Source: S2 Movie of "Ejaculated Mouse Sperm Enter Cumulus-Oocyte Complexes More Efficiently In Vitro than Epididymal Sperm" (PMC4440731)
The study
The authors collect ejaculated sperm from the uteri of CD1 female mice within 30 min of mating, and epididymal sperm from the cauda epididymidis of CD1 males. They incubate both in capacitating medium (37°C, 5% CO2) and compare swimming, acrosome status, protein tyrosine phosphorylation and entry into cumulus-oocyte complexes.

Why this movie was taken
It is part of the first look at how sperm behave on coverslipped glass slides. It shows ejaculated sperm after 2 h under capacitating conditions, in medium containing BSA; slides were coated with agarose only in later experiments. No dye or fluorescent marker is mentioned for this recording; the image is greyscale. The methods describe videotaping at 60 frames/s with a 10x negative phase contrast objective, in a chamber about 20 µm deep; whether this exact setup applies here is not stated. Single panel. The printed clock runs from about 14:47:17 to 14:48:11; whether the footage is continuous is not stated. No scale bar.

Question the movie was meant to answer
How do ejaculated sperm move, and how do they interact with the glass surfaces, after 2 h of incubation?

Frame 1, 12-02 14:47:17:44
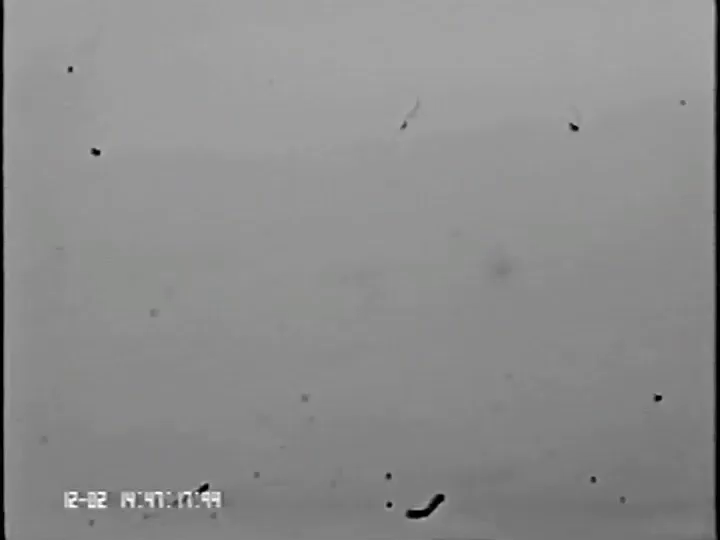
Ejaculated mouse sperm, recovered from the uterus and held for 2 h in capacitating medium, lie sparsely in a thin film of fluid between glass surfaces. Each cell has a compact, hooked head carrying the acrosome, a midpiece packed with mitochondria, and a long flagellum in which dynein motors slide microtubules to make the bends that push the cell forward. From other work, albumin draws cholesterol out of the membrane while bicarbonate raises cAMP and PKA activity. CatSper channels admit calcium, and the beat can become the deep, asymmetric one of hyperactivation. Unlike cauda epididymal sperm, these cells have met accessory gland secretions and uterine fluid, whose proteins can coat the sperm surface and probably alter how it grips glass. The recording asks whether such cells swim freely, stick, or alternate between the two.

At this moment at least one sperm is recognisable in the upper middle by its dense head and faint, fairly straight tail; a second, to its right, seems to trail a faint curved flagellum. The other dark specks show no clear tail and could be heads, other cells or debris. A single frame cannot show which sperm are beating, attached or capacitated.

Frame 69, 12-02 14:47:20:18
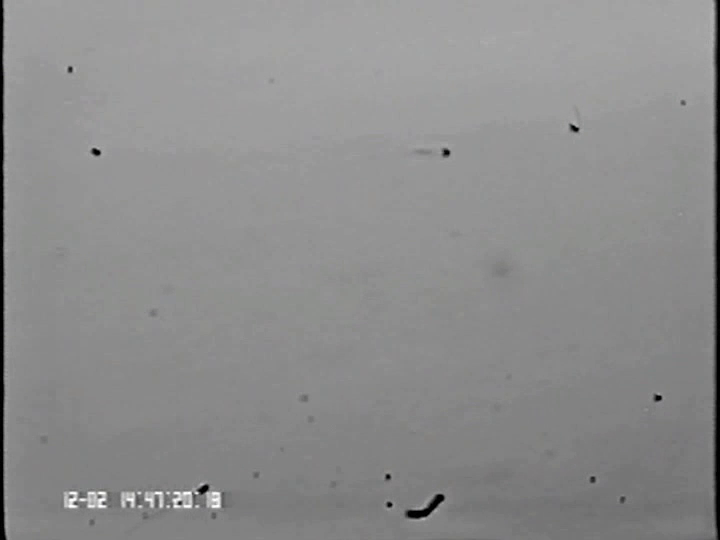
One sperm swims freely with a strong, visible beat, while its neighbour keeps its head in place. For about 1.2 s the swimmer edges down and slightly left; its head then swings widely to right and left about 2.6 times a second, and over roughly 1.3 s the cell gains only about one visible tail length to the right. Its final rightward position, tail trailing, is one extreme of such a swing rather than a settled course.

The flagellum bends into C and U shapes, then reverses. Dynein sliding therefore alternates between the two sides of the axoneme, and bends this deep throw the head across the path. Large head swings with poor progress fit hyperactivation, which calcium entry through CatSper probably supports. The head turns faint in mid-swing and dense at the extremes, perhaps as it rolls, tilts or moves too fast to register.

The neighbour's faint tail supports calling it a sperm, and its fixed head suggests attachment; it dips slightly and returns once while its tail blurs, which could be a small nudge or focus change. An immotile settled cell would look similar.

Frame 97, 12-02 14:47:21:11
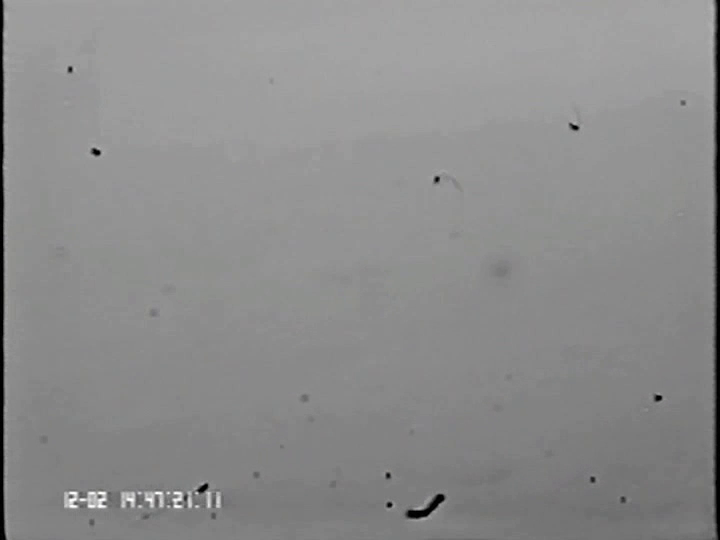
The swimming sperm goes from wide side-to-side head swings to beating almost on the spot. For the first third of a second its head still sweeps about a visible tail length, down and left, then down and right. For the next 0.55 s the head stays within a patch about half a visible tail across, while the tail swings back and forth between its left and its lower right, about three times, and gradually comes to lie mainly below. Little distance is gained.

The tail reverses at least every 0.1 s or so, which shows alternating dynein sliding on the two sides of the axoneme, faster than the earlier wide swings. A head lightly held by the glass would let the flagellum pivot the cell like this, and sperm stuck to glass by their heads do beat around a nearly fixed point. However, this head still shifts more than a firmly stuck one would, so a loose or brief grip and strong turning with little thrust, as in hyperactivation, both remain possible.

The neighbour keeps its head in place, apart from one slight dip, and its faint tail barely changes, so whether it is alive and tethered remains open.

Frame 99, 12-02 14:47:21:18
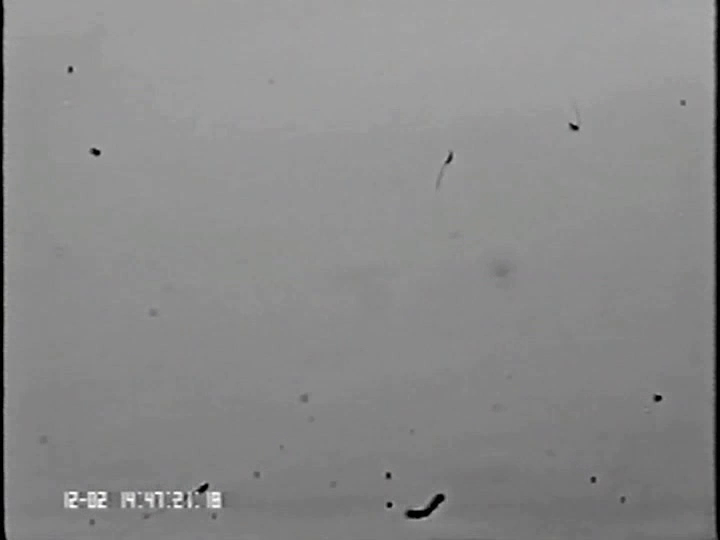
The swimmer whips round within what is probably a fraction of one flagellar beat. In about 0.07 s its head jumps up and to the right, while the visible tail changes from arching rightward and down to trailing below and left in a shallower, oppositely curved line. Most of the swing happens in the first 0.04 s; the head then moves little as more of the tail comes into view, fairly straight.

Dynein activity switching from one side of the axoneme to the other would produce such a bend reversal, and the unbending flagellum would throw the head sideways. The wide swing fits the deep beat of hyperactivation, but rolling could also make the curve appear to flip, and the changed head outline allows for that. One stroke cannot establish a beat pattern.

The head's jump weakens the snagged-head explanation, at least for now, though it could also mark release from brief contact. The neighbour's head and faint tail show no clear change.

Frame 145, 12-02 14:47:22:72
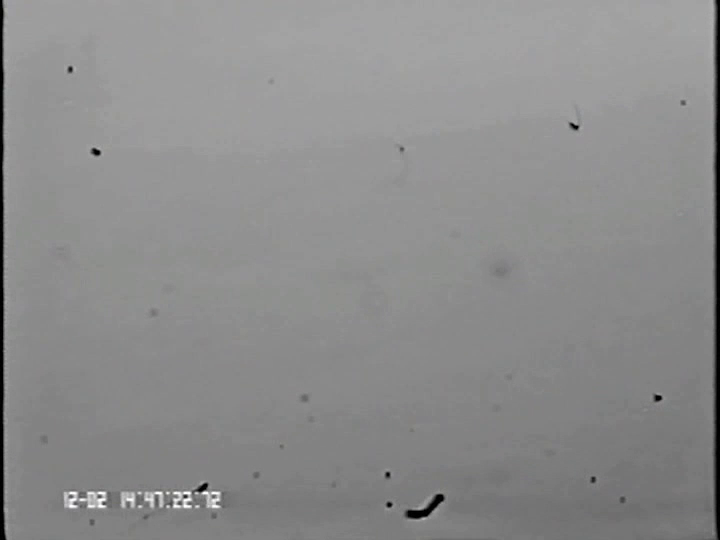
The sperm keeps beating vigorously but gains little ground: over 1.5 s its head ends about one visible tail length to the left. After a first short shift left, its head lingers for about 0.7 s within a patch a third of a visible tail across, while the tail swings between left and below about three times; it then creeps left through several more swings. The tail lies mostly to its left or lower left, so the head shifts toward the tail's side and this is not simple head-first swimming.

Deep, repeated bends with poor progress fit hyperactivation, with dynein sliding alternating sides and probably biased by calcium. A weak, brief hold of the head on glass would also turn beating into pivoting, and the lingering head moves little more than one stuck to glass would; slow net thrust could look the same.

By the end the head is small and faint, and the tail bends below it. The cell has probably rolled or moved in depth, rather than changed its structure. The later travel shows that any grip did not last. The neighbour's head stays fixed, without clear tail beating, so its viability remains unknown.

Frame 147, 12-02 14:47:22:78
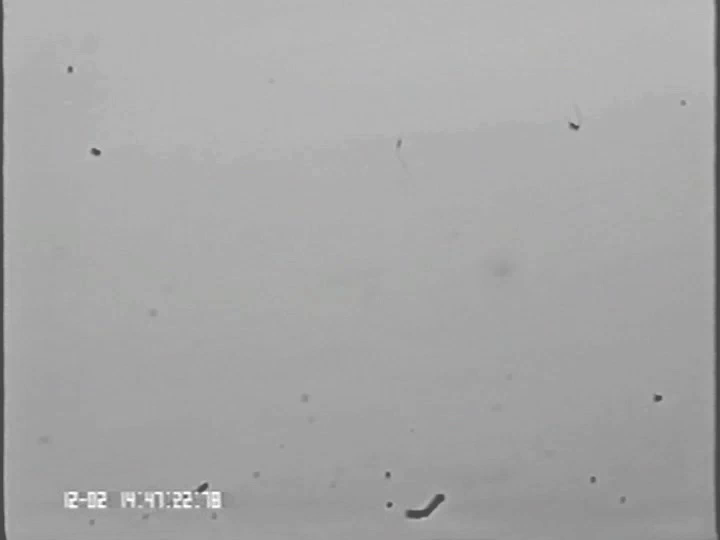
The swimming sperm straightens its flagellum and edges forward head-first. In about 0.06 s the tail opens from a curve that hooked back beneath the cell into a shallower line trailing below and slightly right, while the head moves a short way upward, mostly in the first half of the interval. The head also changes from a compact dot to a narrow shape roughly in line with the tail, so the cell has probably turned or rolled slightly.

A bend that travels toward the tail tip and runs off the end would straighten the flagellum this way, as dynein activity shifts along and between sides of the axoneme. Pushing fluid backward would give the small advance. Rolling could also flatten the curve in view, and the whole picture brightens, so the fainter far tail is not evidence of a change in the cell.

Head and tail now line up with the movement, unlike the earlier shift toward the tail side, but one brief step does not show a return to progressive swimming. The neighbour is unchanged.

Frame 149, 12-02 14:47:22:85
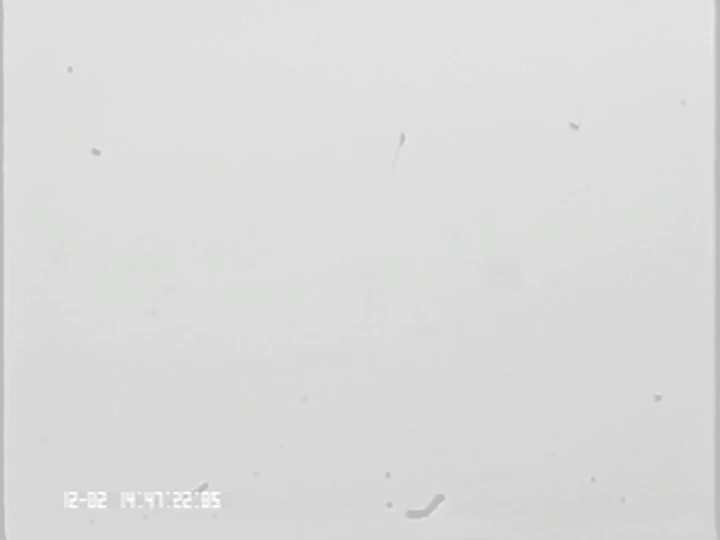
The free sperm swings its tail across to the other side while its head tips and shifts the opposite way, as expected in an unanchored cell driven by its own flagellum. Within 0.07 s the tail goes from trailing below and slightly right to trailing below and left; the head moves a short way up and right, almost all in the first half, then gains no further ground.

Dynein sliding has probably switched to the opposite side of the axoneme, starting the return stroke. With negligible inertia, fluid resistance to the sweeping tail turns the head the other way. Rolling could contribute, since the head now looks longer and tilted. The shallow tail resembles ordinary swimming more than a deep hyperactivated bend, but this is only part of a beat.

The neighbour's head stays fixed; its tail fades as the whole picture brightens, so the fading says nothing about beating or attachment.

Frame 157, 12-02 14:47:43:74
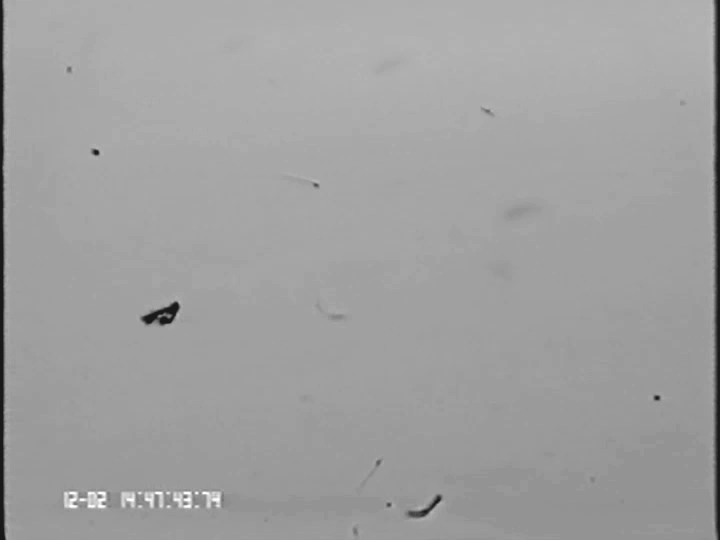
The recording cuts forward about 21 seconds to what is probably another part of the slide, so the earlier swimmer and its neighbour cannot be followed, and the neighbour's absence is not evidence of release. Several small specks and the thick curved body keep their exact places while a dark clump and other sperm appear, so they are dirt in the optics and say nothing about flow or movement of the slide.

In this new group, one central sperm bends its flagellum strongly while others nearby hold still. Within 0.04 s its nearly straight tail becomes a broad arc and its head swings to the right, consistent with dynein sliding biased to one side of the axoneme. The bend is deep enough for hyperactivation, but one stroke cannot establish it, and rolling could exaggerate the curve.

Two other sperm, one above and one below, keep straight tails and fixed heads; 0.04 s is too short to call them attached or immotile.

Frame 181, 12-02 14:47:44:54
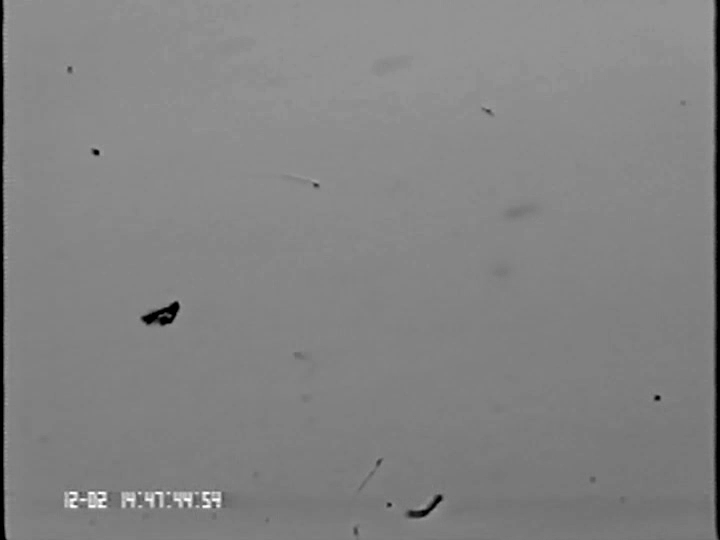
The central sperm is thrashing and tumbling, and it makes little headway for the effort. Over 0.8 s its body lies roughly vertical, then horizontal, then vertical and horizontal again, shifting left, up, right and finally down and left, to end little more than one visible tail length from its start. Repeated changes of direction argue against fluid drift and against a head firmly fixed to glass. Strongly asymmetric dynein sliding, probably sustained by calcium, would keep turning the cell this way. This strengthens the case for hyperactivation beyond the single bend seen earlier, although rolling contributes and individual beats are not resolved.

The head turns dense as the tail points up and right, then the cell fades, so it has probably rolled or changed depth.

The sperm above and below it keep their heads and straight tails in place throughout, long enough for several beats in a motile mouse sperm. They are therefore probably immotile, or stuck along much of their length, rather than tethered only by the head with a vigorously beating tail.

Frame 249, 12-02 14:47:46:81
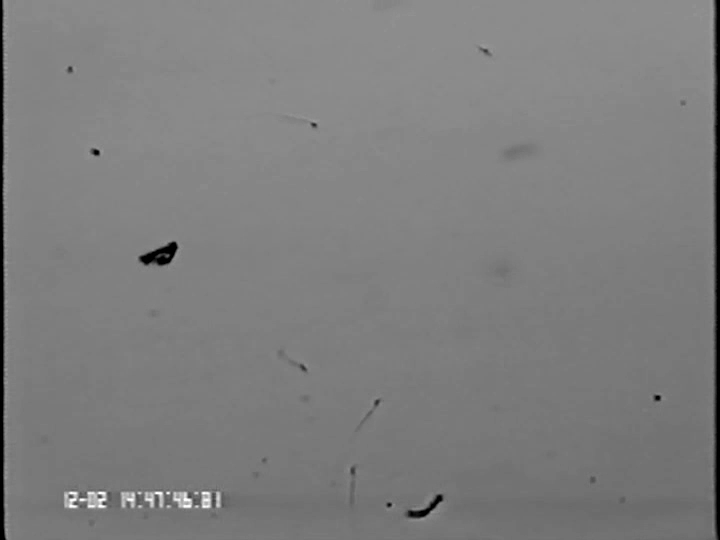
The central sperm alternates between being held by one end and tumbling freely. The operator moves the slide for about 0.3 s, so positions are judged against the stuck sperm and clump. Then one dense end stays within a small fraction of a body length for about 0.45 s, while the rest of the cell swings between left and upward about three times. The flagellum next curls into a tight ring, and the cell leaves, wanders a couple of body lengths and pauses again for about 0.3 s before moving down toward the lower sperm.

Free pivoting with poor thrust rarely keeps one point so still. The held end is therefore probably the head, lightly stuck to the glass, with the dynein-driven flagellum sweeping around it. The deep curl just before departure could have pulled it off, which would suit hyperactivation, although the grip may simply have failed. The second pause is looser and less certain. The cell also fades and sharpens between holds, probably by rolling or moving in depth.

The two straight-tailed sperm keep their places once the slide stops, which supports attachment or settling on glass. A third, now fully in view below them, looks the same. Whether any is alive remains open.

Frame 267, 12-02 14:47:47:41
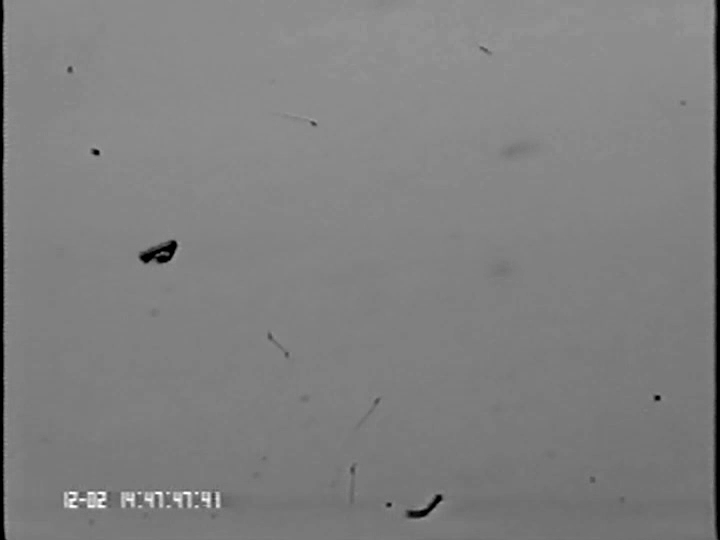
The central sperm swims a nearly closed clockwise loop between its pauses, so flagellar power goes into turning rather than distance. In 0.6 s it shifts down, left, up and then right, covering about four visible body lengths, while the middle of the cell ends less than one from its start. In the first 0.1 s its head swings from the lower right of the cell to the lower left; it then travels left head-first with the tail trailing and swinging, and rises partly broadside with a curved tail. The head does not stay at one point during this travel.

The tail bends to both sides along the way, so the beat is two-sided. A lasting bias in dynein sliding toward one side, probably supported by calcium, would curve the path and fits hyperactivation. Fluid drag near glass could also do so. The cell fades and then sharpens more than its stuck neighbours, suggesting movement in depth or rolling.

The straight-tailed sperm stay put, so slide movement does not explain the loop.

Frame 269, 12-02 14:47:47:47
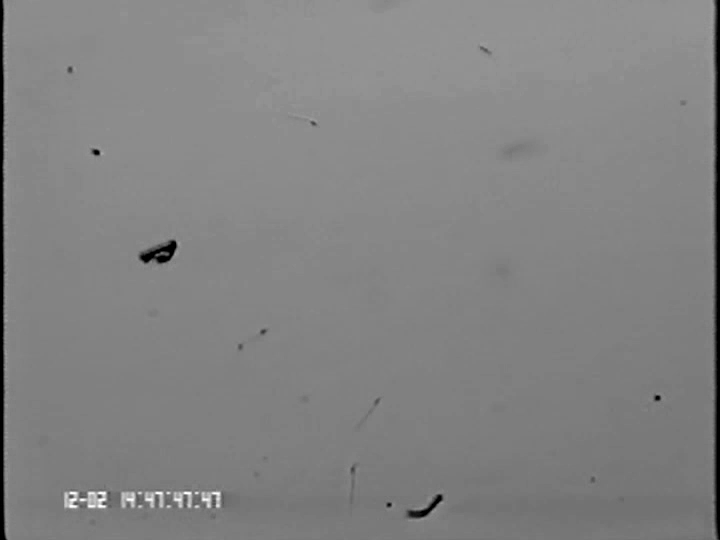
The central sperm swings through about a quarter turn in 0.06 s, pivoting about its upper end. That end barely shifts while the other sweeps from its lower right to its lower left, clockwise as seen. Midway only the upper end is dense, with a faint trace beneath it, so the moving part probably bends, blurs or passes through depth rather than rotating as a stiff rod.

A large flagellar bend, probably dynein sliding under calcium control, would power so fast a swing and fits hyperactivation. The steady upper end is probably the head, briefly touching the glass while the tail sweeps, much as in the earlier pause when one end stayed still through several swings. Free flexing could also leave one end nearly still for so short a time.

Both ends look dense; the moving one is probably a bent or end-on part of the flagellum rather than a second head.

The straight-tailed sperm hold their places, so slide movement does not explain the swing.

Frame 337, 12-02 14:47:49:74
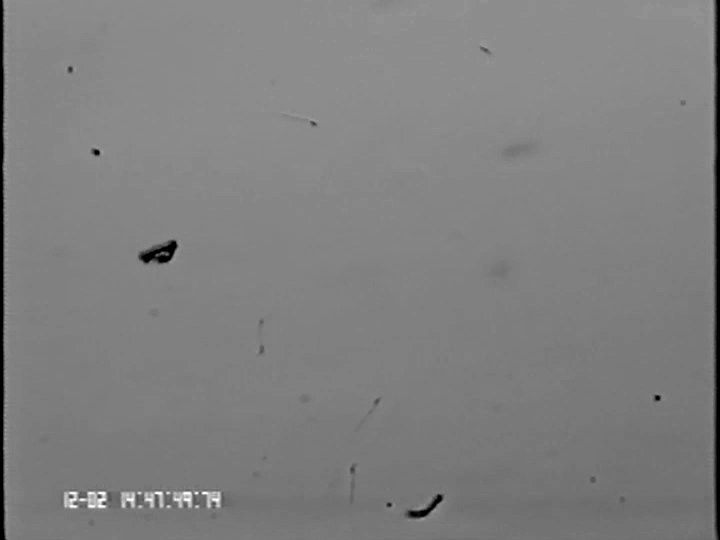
The central sperm breaks free, swims one clockwise loop, and is then caught again, twice, by one end. The end that was held at the start stays put for about 0.3 s more; the cell then leaves and travels right, down, left and back up in about a second, a circuit roughly two to three visible body lengths across. Its head next stays within less than half a body length for about 0.35 s while the tail swings beneath it, shifts about one body length, and holds again for about 0.65 s to the end, as the tail beats and its average direction turns clockwise from the left to above it.

The still end is probably the head lightly stuck to glass, and the sweeping flagellum pivots the cell about it. A beat that is two-sided but biased, probably with calcium support, would explain both the looping when free and the turning when held. In mice, hyperactivation is known to help sperm swim in viscous fluid and detach from the oviduct lining (PMC8147001); here it may likewise help break weak contacts with glass, though release has no visible cause.

The straight-tailed sperm stay put; whether they are alive remains open.

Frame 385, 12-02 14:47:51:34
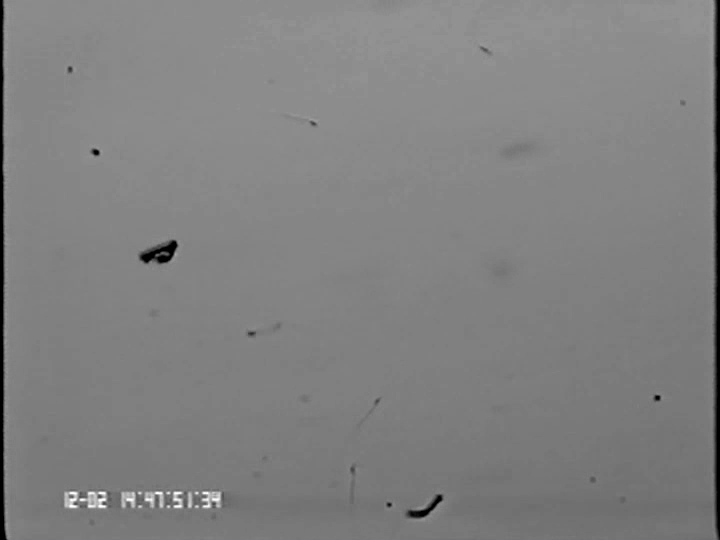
The central sperm is held by its head for most of the last second while its tail keeps beating. First it shifts left and up, pauses for about 0.2 s, and moves right and down. Its dense end then stays within about a third of a body length for 0.9 s. During that time the tail swings to and fro many times, and its average direction turns clockwise from the left of the head, over the top, to the lower right. The hold ends as the head moves off to the left.

Tight circling cannot give a head fixed through every view while the tail turns about it, so this is probably brief adhesion of the head to the glass, which acts as a pivot. Dynein sliding alternates sides, but an uneven beat, probably biased by calcium as in hyperactivation, would turn the tethered cell steadily one way. That the same turning direction appears when it swims free points to the cell's own beat rather than to the contact. The release shows that the grip is weak or reversible; no structural cause is visible.

The straight-tailed sperm do not move, consistent with being stuck or immotile.

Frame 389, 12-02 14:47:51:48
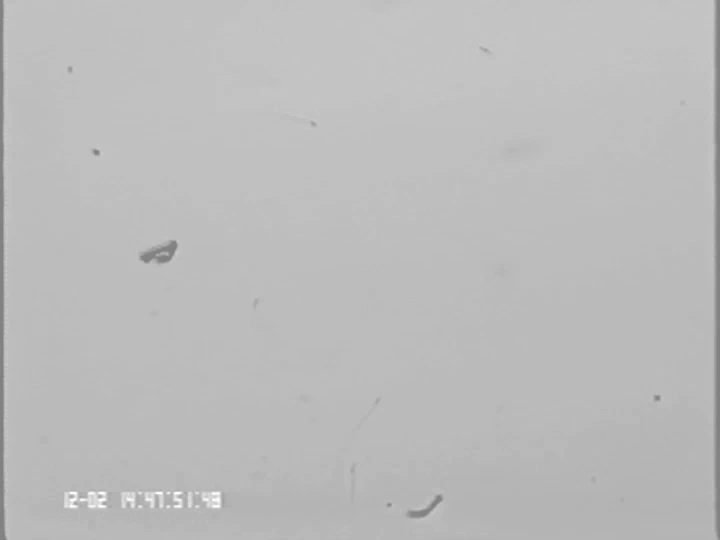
The central sperm, now free of the spot that held it, swims upward about one visible body length in 0.14 s, mostly head-first, as its tail swings from side to side. The dense end first shifts slightly left, then right, then climbs. Behind it the tail lies to the right, then lower right, lower left, lower right again, and finally almost straight below. Dynein sliding has probably alternated between the two sides of the axoneme, driving bends both ways and making the head yaw. With only a few views per swing the beat rate is roughly known at best, and rolling could mimic some of the swings.

The left-then-up path fits the start of another clockwise loop. Hyperactivation would therefore mean an uneven but still two-sided beat, probably biased by calcium, rather than one fixed bend. The head moves on in every view, so nothing now holds it to the glass.

The straight-tailed sperm stay put; because the whole picture brightens, their fading and the swimmer's are not cellular changes.

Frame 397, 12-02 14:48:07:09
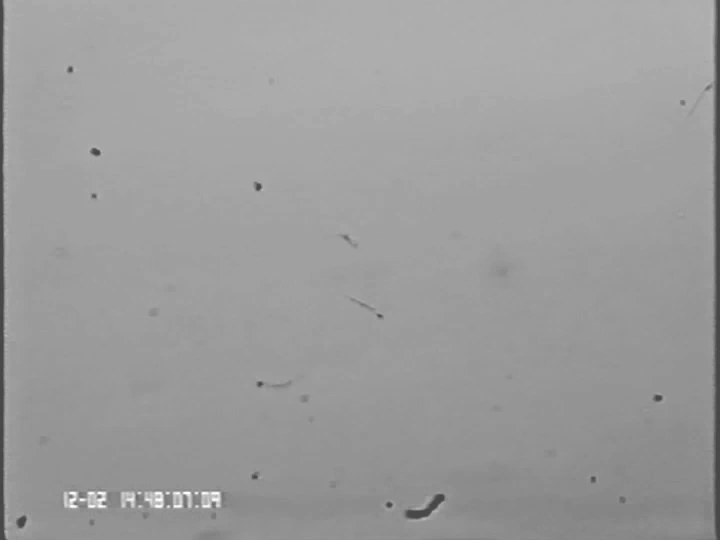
The recording jumps about 15 seconds to what is probably another group, where one sperm sweeps its flagellum while its head barely moves. Just before the cut, the looping swimmer is still turning from upright to nearly horizontal within 0.03 s; its later fate is unknown.

In the new group, the lower-left sperm's tail changes in 0.03 s from curving up and right to a shallow arc lying almost level to the right. The change of direction is too large for the fading-in picture to explain, so dynein is probably driving an active stroke. A free head would usually be turned or pushed the opposite way by fluid drag, so its near-stillness makes head attachment to glass with a beating tail plausible, unlike the earlier straight-tailed cells. However, one partial stroke cannot establish attachment, since a free head can pause briefly.

The straight-tailed sperm nearby, a shorter-looking one above it and one at the field edge do not change, but this interval is too short to judge whether they are stuck or immotile.

